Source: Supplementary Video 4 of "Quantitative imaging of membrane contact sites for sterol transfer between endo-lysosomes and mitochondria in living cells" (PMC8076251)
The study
The authors use live-cell fluorescence imaging and image analysis to examine the spatial relationship between late endosomes/lysosomes (endo-lysosomes) and mitochondria in human skin fibroblasts, in connection with how cholesterol reaches mitochondria. NPC2 is a small soluble sterol-binding protein found inside endo-lysosomes.

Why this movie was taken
It is one of several zoomed regions from time-lapse recordings made to follow both organelles over time. The cells are fibroblasts from a patient lacking functional NPC2 (NPC2−/−), incubated for 72 h with 100 nM purified bovine NPC2 protein tagged with Alexa546, which marks endo-lysosomes (red). Mitochondria are stained with MitoTracker Green (green). Yellow or orange means that the two signals overlap in the image. Single panel, two-colour overlay, spinning disk confocal microscope, 37 °C and 5% CO2. One image every 1 s for 3 min (180 frames). No clock or scale bar is printed; the scale of this crop is not stated.

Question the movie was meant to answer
How do the NPC2-containing endo-lysosomes and the mitochondria move and sit relative to each other over time?

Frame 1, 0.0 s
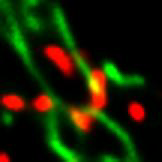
These patient fibroblasts cannot make working NPC2, the soluble protein that, in normal cells, takes cholesterol freed from LDL inside late endosomes and lysosomes and helps pass it to NPC1 in the limiting membrane for export. After 72 h of feeding, the cells have taken up tagged NPC2 and packed it into endo-lysosomes, so Alexa546 reports compartments that have received the missing protein, though not whether sterol is leaving them. Mitochondria need some cholesterol, for membranes and oxysterol synthesis, and one proposed supply route is direct transfer where the two organelles touch. The movie asks how long and how closely they stay together.

At the start, the mitochondria form long, thin tubules, partly aligned and apparently branching or crossing, with a few short pieces, as expected of a spread fibroblast's network. The NPC2-filled endo-lysosomes are round to elongated; the longer ones may be tubules or unresolved neighbours. Several already sit against mitochondria: one lies along the end of a tubule with overlapping signal, another sits beside a junction-like site, and a third overlaps a tubule crossing between them. Others lie free. Overlap at this resolution means proximity within a few hundred nanometres, not proven membrane contact, and one frame cannot separate tethering from chance passing.

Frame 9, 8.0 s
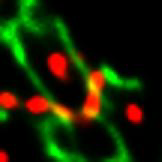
Over these eight seconds the endo-lysosomes and mitochondria shift locally, yet most close pairings hold. The endo-lysosome near the crossing tubule moves along the mitochondrion toward the rounder endo-lysosome by the branch site. It lines up lengthwise with the tubule by about 4 s and abuts its neighbour at 5 s; the two then remain distinguishable, so touching is not evidence of fusion or content exchange. Faint NPC2 signal stays behind, perhaps a thin extension, a separate vesicle or part of the compartment out of focus.

The long endo-lysosome keeps its overlap while narrowing where the mitochondrion crosses. Faint MitoTracker signal on its far side suggests the tubule continues past it, rather than ending there as I first described. Tethering, or confinement by shared microtubules, could explain this persistence. The unattached elongated endo-lysosome becomes shorter and rounder between 5 and 7 s, through relaxation or tilting. Meanwhile, the mitochondrial network bends and its lower loop shifts, so mitochondria also reshape these encounters.

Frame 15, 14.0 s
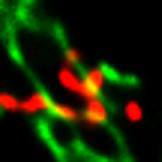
The long endo-lysosome on the mitochondrion now divides in two. Its waist, where the tubule passes beneath it, gives way at 9 s, and by 11 s an upper and a lower NPC2 body are clearly apart. They draw close again by 12–13 s but keep separate cores. Membrane fission fits this best, though a neck too thin to resolve could still join them. Each daughter keeps some mitochondrial overlap, so the compartment splits in place rather than being released from the mitochondrion.

The endo-lysosome lying free between the two long mitochondrial tubules then reaches this pair. It stretches toward them from 9 s, faint NPC2 signal bridges the gap from about 11 s, and its body shifts forward between 13 and 14 s to meet them. A thin leading extension followed by the body suggests motor pulling along a microtubule, though neither is labelled. A small NPC2 spot on the same mitochondrion, seen briefly at 1–3 s and clear again from 10 s, stays in place as the larger body leaves, so it is probably a separate vesicle. On the opposite tubule, overlap persists while the mitochondrion shifts across its endo-lysosomes.

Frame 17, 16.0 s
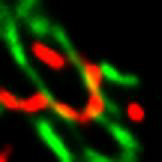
The endo-lysosome that had just reached the cluster reverses and leaves, so its "joining" was only a brief visit of a second or two. At 15 s its body has backed off a little, with a tapered end still pointing at the cluster; by 16 s it has moved much farther and lies free, as a compact rod, between the two long mitochondria. This slow-then-fast release suggests a brief hold giving way to motor pulling, perhaps through a switch between dynein and kinesin. It leaves as a discrete body, which argues against full fusion.

The two daughters of the long endo-lysosome, now the upper and lower residents, keep their overlap with the mitochondrion. The small NPC2 spot farther along that tubule fades to a faint trace by 16 s, so it may have moved or left focus. NPC2 signal strengthens between the lower resident and the endo-lysosome on the opposite mitochondrion, probably a thin extension or a small vesicle.

The mitochondrial network itself gives way nearby. The limb joining the lower loop to the opposite tubule loses most of its MitoTracker signal by 16 s, and its remnant becomes a straight, thick, bright rod. Fission or detachment followed by recoil would explain the gap and the thickening together; thinning or tilting out of focus would look similar.

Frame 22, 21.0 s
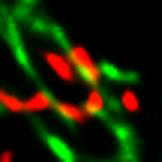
The upper resident endo-lysosome now slides along its mitochondrion without letting go. It moves away from its lower neighbour from 16 to 18 s, slips back at 19 s, then advances again by 21 s, leaving a clear gap while still overlapping the tubule. This stop-and-go motion fits motors working against a hold or an opposing motor; a tether that slides or re-forms, or a microtubule running alongside, could keep it close. By 21 s a locally brighter MitoTracker segment bulges beside it, so the mitochondrion is probably shifting or bending too.

The former visitor drifts back by 18 s and turns parallel to this tubule, then stays nearly still across a narrow gap, so its release was not a sustained departure. The lower resident barely moves and keeps its overlap. The NPC2 bridge from it to the opposite endo-lysosome is strong from 17 to 20 s and dims by about a third at 21 s, as that compartment's elongated body shifts. A weaker link remains, so the two have not clearly parted; an extension or a small vesicle between them still fits.

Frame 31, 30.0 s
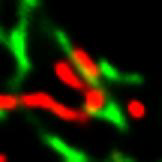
The mitochondrial network breaks up further around endo-lysosomes that largely hold their places. The tubule that crossed the elongated NPC2 compartment loses its overlap between 22 and 24 s, then shortens away and by 27 s is thick and bright. That pairing, persistent until now, was therefore reversible. The NPC2 bodies on either side of the crossing then form one continuous strand by 26 s, through fusion, re-widening of a constricted tubule or close apposition. On the opposite mitochondrion, the limb to the lower loop is lost between 26 and 27 s, leaving a bright, pointed piece beside the lower resident.

Shortening with thickening suggests fission or detachment followed by recoil, though tilting out of focus could mimic it. In other cells, lysosomes sat at 43 of 73 mitochondrial divisions, yet only 3 of 100 lysosome–mitochondrion contacts that also involved the ER ended in division [PMC8429648]. The break at the NPC2 compartment fits the first figure, but the second shows that contact alone does not predict a cut.

Both residents keep their mitochondrial overlap; the upper one slips toward its neighbour at 24 s and returns by 26 s. By 30 s the former visitor advances again, with faint NPC2 signal reaching the lower resident.

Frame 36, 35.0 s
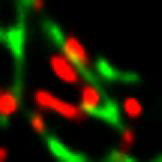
The long NPC2 strand probably divides here, and a small carrier leaves it along a mitochondrion. One end of the strand swells by 32 s and grows a protrusion by 34 s. A second later the strand is a shorter rod, and a separate NPC2 body sits, with slight overlap, on the faint tubule leading to the lower mitochondrial loop. Membrane fission followed by motor pulling fits this, but a vesicle already lying against the strand could simply have moved away. The neighbouring NPC2 compartment rounds up.

Beside it, a thin MitoTracker-positive limb becomes clearer from 33 s, reaching down to that compartment. This weakens my earlier fission reading there: the tubule may have thinned or left focus, or has regrown.

The upper resident slides farther along its mitochondrion until 33 s, then slips back slightly, still overlapping; the lower resident holds. Another small NPC2 body appears at the pointed mitochondrial tip at 33 s and reaches toward the lower loop by 35 s, near the lost limb's path, perhaps on a shared microtubule.

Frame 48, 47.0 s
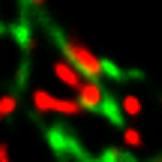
The endo-lysosomes keep touching and parting while the two residents hold on to their mitochondrion. The former visitor meets the lower resident around 41 s, separates by 43 s, stretches back by 45 s and shortens again by 47 s, leaving only faint NPC2 signal between them. Such repeated contacts resemble the "kiss-and-run" exchange known from other cells. The visitor ends slimmer, but tilting could explain that as well as content loss.

The upper resident elongates along its tubule, slipping back at 43 s before advancing until it abuts the short neighbouring mitochondrion. It may now lie close to two mitochondria at once, still consistent with motor pulling along a shared track. The lower resident keeps its overlap although the bright mitochondrial piece beside it narrows and realigns.

Small carriers behave differently. The one on the faint lower tubule is nearly gone by 37 s, so its pairing was brief or it left focus. Near the pointed tip, NPC2 signal fades, reappears as a streak at 45 s and is a bright, round body by 47 s, probably a moving or refocusing vesicle.

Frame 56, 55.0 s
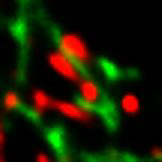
The upper resident endo-lysosome makes a brief round trip along its mitochondrion. It advances until it meets the lower resident at 50–51 s, separates by 52 s as an elongated body, then runs quickly back past its starting point by 54 s and rounds up, still overlapping the tubule. This persistent pairing with reversal favours opposing motors on a track beside the mitochondrion, or a tether that can slide, over a fixed anchor. Separation as distinct bodies argues against full fusion.

The former visitor lengthens, touches the lower resident by 54 s, then draws back with a faint NPC2 bridge, so its earlier slimming need not mean content loss. The lower resident now overlaps less as a mitochondrial limb emerges beside it.

The long NPC2 strand pinches in its middle by 55 s but stays joined, perhaps before division. Nearby, the faint mitochondrial tubule brightens and reaches another endo-lysosome with overlap, probably by regrowing or refocusing. The small body near the pointed mitochondrial tip fades from 51 s and is gone by 54 s.

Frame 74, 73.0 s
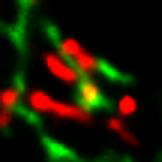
The mitochondrion now comes to the lower resident endo-lysosome, which barely moves. Its limb meets the resident's lower edge by 58 s and thickens there through 67 s; the pair then overlap almost completely by 70 s and still do at 73 s, while the limb away from the resident thins. Mitochondrial retraction or bending could bring this about, and a tether might guide it, but one organelle lying above the other would look the same.

The upper resident swings toward the short mitochondrion at 58 s, slides toward the lower resident by 64 s, then retreats. By 73 s it is two-lobed, spanning the gap between both mitochondria, through constriction or two abutting compartments.

The long NPC2 strand's pinch refills by 73 s, so my suggestion of impending division was wrong. A small carrier appears by 70 s and moves toward the free round endo-lysosome with a trailing tail, probably motor-driven. That round body stays nearly still without visible mitochondrial overlap, so stillness alone does not show mitochondrial tethering.

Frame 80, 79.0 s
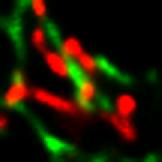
The long NPC2 strand hands part of itself to the endo-lysosome on the opposite mitochondrion. Its swollen end advances until faint NPC2 signal bridges them at 76 s, and at 77 s strand and recipient share one outline. By 78 s they are apart again: the strand has lost more than a third of its area while the recipient has about doubled and now overlaps its mitochondrion. Loss and gain roughly match within two seconds, so division of the swollen end with fusion or docking to the recipient is the likeliest reading; a focus change would have to act oppositely on two neighbours.

An incoming endo-lysosome follows the middle mitochondrion from 75 s. The former visitor stretches toward it at 76 s and is linked to a small NPC2 body from 77 s, probably by a pulled-out tubule.

The mitochondrial limb brightens along the visitor, overlapping it briefly, while the lower resident keeps only partial overlap. The upper resident's lobes blur together, then reappear. Near the round body, the small carrier's brightest part moves to its far end, so my "trailing tail" reading is doubtful; NPC2 signal joins the two at 79 s.

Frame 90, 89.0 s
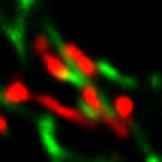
The slender NPC2 carrier merges its signal with the free round endo-lysosome. The joined outline is more than twice the round body's earlier area at 80–81 s; from 83 s the body is round again but about a third larger, with a dimmer carrier still against it. Brief fusion with partial transfer could do this, and so could close docking.

The mitochondrial tubule linking the lower loop to the endo-lysosome on the opposite mitochondrion gives way, probably by fission or detachment and recoil. It still reaches that NPC2 compartment at 84 s, ends in a free tip by 86 s and is a shorter, thicker, brighter piece by 89 s. The endo-lysosome stays put with little remaining overlap, so the mitochondrion ended this pairing, though tilting could exaggerate the shortening.

Between the two long mitochondria, the bright limb shuttles between endo-lysosomes. It withdraws from the lower resident to lie along the former visitor at 81–82 s, leaving a small stub behind, extends back to overlap the resident by 87 s, then bends onto the visitor's tip by 89 s. Contact here is remade within seconds.

The incoming endo-lysosome reaches the small NPC2 body by 84 s; their joint signal shortens and dims by 89 s, through transfer or loss of focus.

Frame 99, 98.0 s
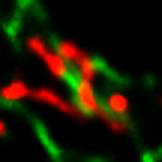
The free round endo-lysosome gains a mitochondrial partner. A faint tubule growing up from the far side reaches the central mitochondrial limbs by 91–92 s, and MitoTracker signal under the round body, at background until 91 s, doubles at 92 s and is about four times higher by 98 s. The endo-lysosome shifts by only about a third of its diameter, so mostly the mitochondrion comes to it. Its carrier separates by 91–92 s and it shrinks back toward its former size by 97 s, which favours docking over lasting uptake.

The bright mitochondrial limb again pulls away from the lower resident and returns. By 92 s it lies along the former visitor's far end, with only a small stub left by the resident; by 94 s it spans from the visitor to the resident and stays along its side through most of the time to 98 s. This repeats the 81–87 s excursion, perhaps guided by a shared microtubule.

The upper resident becomes two-lobed again; its lower lobe overlaps the short mitochondrion and reaches toward the lower resident.

The lower-loop mitochondrion stretches out again by 90 s, with faint signal rejoining the opposite tubule by 98 s, so reversible thinning or tilting now fits better than fission. The NPC2 body beside the visitor also brightens again, making loss of focus likelier than content transfer. The shifting NPC2 strand again bridges to the opposite endo-lysosome.

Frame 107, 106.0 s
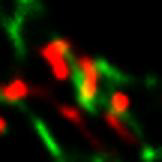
The upper resident endo-lysosome leaves its place on the mitochondrion and joins the lower resident. It stretches toward its neighbour at 99 s, and by 101 s the two form one continuous elongated body that lasts through 106 s. This is longer than most of their earlier contacts, so fusion is possible, but close docking would look the same. Faint overlapping NPC2 signal stays at the vacated mitochondrial site, probably a remnant or a small separate vesicle.

The bright mitochondrial limb keeps its overlap with the joined body's lower end, but loses the former visitor. Their tips still touch at 102 s; by 106 s the visitor has drawn back and become shorter and bulkier, its far end meeting the leftover NPC2 spot. It may have absorbed nearby NPC2 material, or simply recoiled.

The NPC2 strand slides away from the opposite endo-lysosome after 103 s, leaving a faint trail and becoming a small, compact body, which suggests motor pulling. That endo-lysosome stays put, so their bridge was again temporary.

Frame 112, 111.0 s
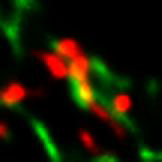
The joined residents come apart again, so their long contact was more likely docking than complete fusion. By 107 s the upper part thins and stretches back toward the NPC2 spot at the vacated mitochondrial site. At 108 s it lies there against the former visitor, leaving the lower resident as a small round body overlapping the mitochondrial limb. The upper part probably recoiled or was pulled by motors, while the lower one stayed held by its mitochondrion. By 110 s NPC2 signal again reaches the lower resident, forming a lobed chain along the mitochondrion, while the visitor becomes distinct from it.

The slender NPC2 carrier near the free round endo-lysosome shifts to meet the lower resident's end at 110–111 s, roughly in line with the chain, as though sharing a track. The compact body from the former strand moves farther toward the lower mitochondrial loop along its faint NPC2 trail, a directed path that favours motor transport; the endo-lysosome it left stays in place.

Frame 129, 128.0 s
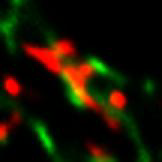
The upper resident endo-lysosome's material now swings from the vacated mitochondrial site to the short mitochondrion, making a branched NPC2 cluster that spans two mitochondria. A faint arm reaches the short mitochondrion's tip by 120 s and strengthens at 122 s. By 125 s a lobe sits there, joined to the lower resident, and the vacated site is nearly empty, so a body or its contents probably moved along the arm. At 128 s a bright body is back at that site against the visitor while the lobe remains. Partial return, a second vesicle or refocusing could explain this.

The lower resident and slender carrier form a continuous streak along the mitochondrion by 114 s that persists, consistent with a shared track or a tubule. The visitor's tapered tip lengthens away from the cluster, probably under motor pulling.

Across the gap, the opposite endo-lysosome probably divides. It stretches into a dumbbell at 116 s with one lobe on its mitochondrion, and one second later only the free half remains, at about half the area. The mitochondrial overlap goes with the missing lobe. A small NPC2 body appears just below and a neighbouring endo-lysosome enlarges slightly, so some of the lost material may have passed to it; the rest may have left focus. The former strand's compact body reaches the lower loop and overlaps it.

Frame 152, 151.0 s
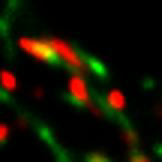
The bright mitochondrial mass beside the lower resident divides, and its larger part runs along the former visitor. It stretches at 129 s and by 130 s is two pieces: about a third stays by the lower resident, while the rest slides under the visitor and emerges at its far tip by 132 s, roughly four endo-lysosome diameters from where it started. The MitoTracker-positive area of the two pieces matches that of the stretched mass, so fission and transport in the plane fit better than refocusing, though a very thin bridge could remain. The lost overlap at the lower resident and the gained overlap at the visitor are thus two sides of one mitochondrial movement. The piece slides back to overlap most of the visitor by 143 s; by 151 s the visitor extends beyond it.

The NPC2 chain sorts back into separate endo-lysosomes. The lobe at the short mitochondrion fades by 132 s. The visitor lines up end to end with the lower resident, but a gap opens by 136 s and is wide by 140 s, favouring docking or division over lasting fusion.

The round body at the vacated site stretches toward the short mitochondrion and becomes a rod. From the lower resident's streak, a small body separates by 146 s and runs along the neighbouring mitochondrial tubule at one to two of the round endo-lysosome's diameters per second, reaching the tubule's far end by 148 s, probably motor-driven; a dimmer NPC2 body lies on the same tubule at 151 s.

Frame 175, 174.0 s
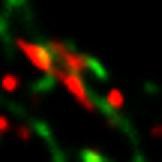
The rod-like endo-lysosome beside the former visitor apparently divides and passes part of its contents to it. At 155 s the two flank the same mitochondrial piece. At 158 s two NPC2 bodies joined by a dim strand lie where the rod was, the far one pulled well beyond the visitor; it returns at 159 s and merges with the visitor's signal at 160–161 s. The combined NPC2 area is about the same before and after, as expected if the far body came from the rod. The visitor then stays bulky through 170 s while the rod stays dimmer, making partial fusion more plausible than in the earlier brief contacts, though docking or focus changes remain possible.

The visitor grows a tapered tip, probably under motor pulling, while faint NPC2 signal connects its other end to the lower resident from 166 s.

The visitor loses its mitochondrial overlap by 159 s, when a mitochondrial piece appears on its other side. That piece arcs to the lower resident's limb by 166–170 s, then shortens toward the visitor by 173–174 s, leaving the resident's edge. Overlap also returns on the visitor's inner side at 174 s, so mitochondria again exchange partners within seconds. The NPC2 body on the tubule leading away from the lower resident travels on and is gone by 162 s.

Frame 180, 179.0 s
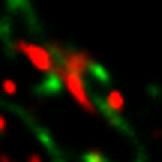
The former visitor endo-lysosome loses its mitochondrial partner within a second: the strong overlap on its inner side is gone by 175 s, just as the mitochondrial piece at its other edge brightens and compacts. The mitochondrion probably slid past or retracted, though refocusing could contribute. That piece then stays beside the visitor and near the lower resident, so proximity outlasts overlap.

The dim rod-like endo-lysosome reaches the tip of the short mitochondrion at 176 s, then gathers into a compact lobe and joins the lower resident by 178 s. Their signal remains continuous at 179 s, consistent with docking or early fusion; earlier separations make docking the safer reading. A small NPC2 carrier travels beside the opposite mitochondrion toward the lower loop, mostly by 176 s, probably on a parallel microtubule.

Over three minutes, individual overlaps are made and broken, yet the lower resident almost always has a mitochondrion within its own radius, whichever organelle moves. MitoTracker signal has by now fallen by about half, so part of the weaker overlap at the end is dimmer label rather than separation. Such lasting proximity could offer chances for sterol transfer, but this movie cannot show transfer itself.

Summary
The NPC2-deficient fibroblast has loaded supplied NPC2 into endo-lysosomes, which share crowded cytoplasm with a mitochondrial network that keeps changing shape. At 0 s several endo-lysosomes overlap mitochondria while others lie free. A long endo-lysosome on one mitochondrion divides at 9 s into an upper and a lower resident that both keep some overlap. Mitochondrial limbs detach or thin at 14–16 and 22–27 s, and a long NPC2 strand forms. The upper resident slides back and forth along its mitochondrion (16–54 s), consistent with opposing motors. The lower resident moves less, and a mitochondrial limb comes to overlap it strongly by 70–73 s, then withdraws and returns (81–98 s). The strand gives up part of itself to a neighbour (76–78 s). The residents join at 101–106 s and separate by 108 s, favouring docking over full fusion. An endo-lysosome on the opposite mitochondrion probably divides at 116–117 s. Between 128 and 132 s a bright mitochondrial mass divides, and most of it slides along the former visitor. By 179 s overlap looks weak, but MitoTracker has dimmed by about half and mitochondria remain close. Sterol transfer was not measured.

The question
The movie answers this partly. Endo-lysosomes glide along mitochondria and stay beside them for minutes, while individual overlaps last from about a second to tens of seconds and are often remade. From 11 s, the lower resident has MitoTracker signal within its own radius in about 95% of frames. Either partner can move: endo-lysosomes slide along mitochondria (16–54 s), and mitochondria approach or leave nearly still endo-lysosomes (58–73, 81–98, 128–132 s). The frames at 0, 73 and 111 s show strong overlap; 30 s shows partial overlap beside largely free compartments. One small region in one focal plane cannot distinguish tethering from crowding, shared tracks or vertical stacking. Overlap here also does not clearly exceed what is found when the mitochondria are displaced by about one endo-lysosome length, so contact beyond chance is not shown.

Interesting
First, endo-lysosomes repeatedly bridge, join, divide and separate. At 76–78 s the strand loses more than a third of its area while a neighbour about doubles, so NPC2 is probably redistributed among compartments; most other meetings end in separation. In other cells too, most lysosome–lysosome tethers end by untethering rather than fusion, and mitochondrial Mid51/Fis1 drives this [PMC9437119], so the nearby mitochondria might help part them here. Photoactivating a lumenal cargo in one compartment, with a separate membrane marker and Fis1 mutants, would test both ideas.

Second, mitochondrial limbs beside endo-lysosomes thin or vanish, shorten into bright pieces, then reappear (14–35, 84–98 s). I have low confidence in fission there, since tilting looks similar. The division at 129–130 s is firmer, because the stretched mass is accounted for by two pieces. Fast volumetric imaging with labelled Drp1 and a photoactivated matrix marker would separate these.

Third, the round endo-lysosome has little or no mitochondrial overlap until 91 s, then gains it from 92 s as a mitochondrial tubule grows past it, and usually keeps a mitochondrion against it afterwards. It drifts about one and a half diameters over the movie, but with its surroundings, so mainly the mitochondrion closes the gap. The new pairing is fairly secure; recruitment is a guess. Labelled microtubules, acute nocodazole and a split-fluorophore contact reporter would test it.

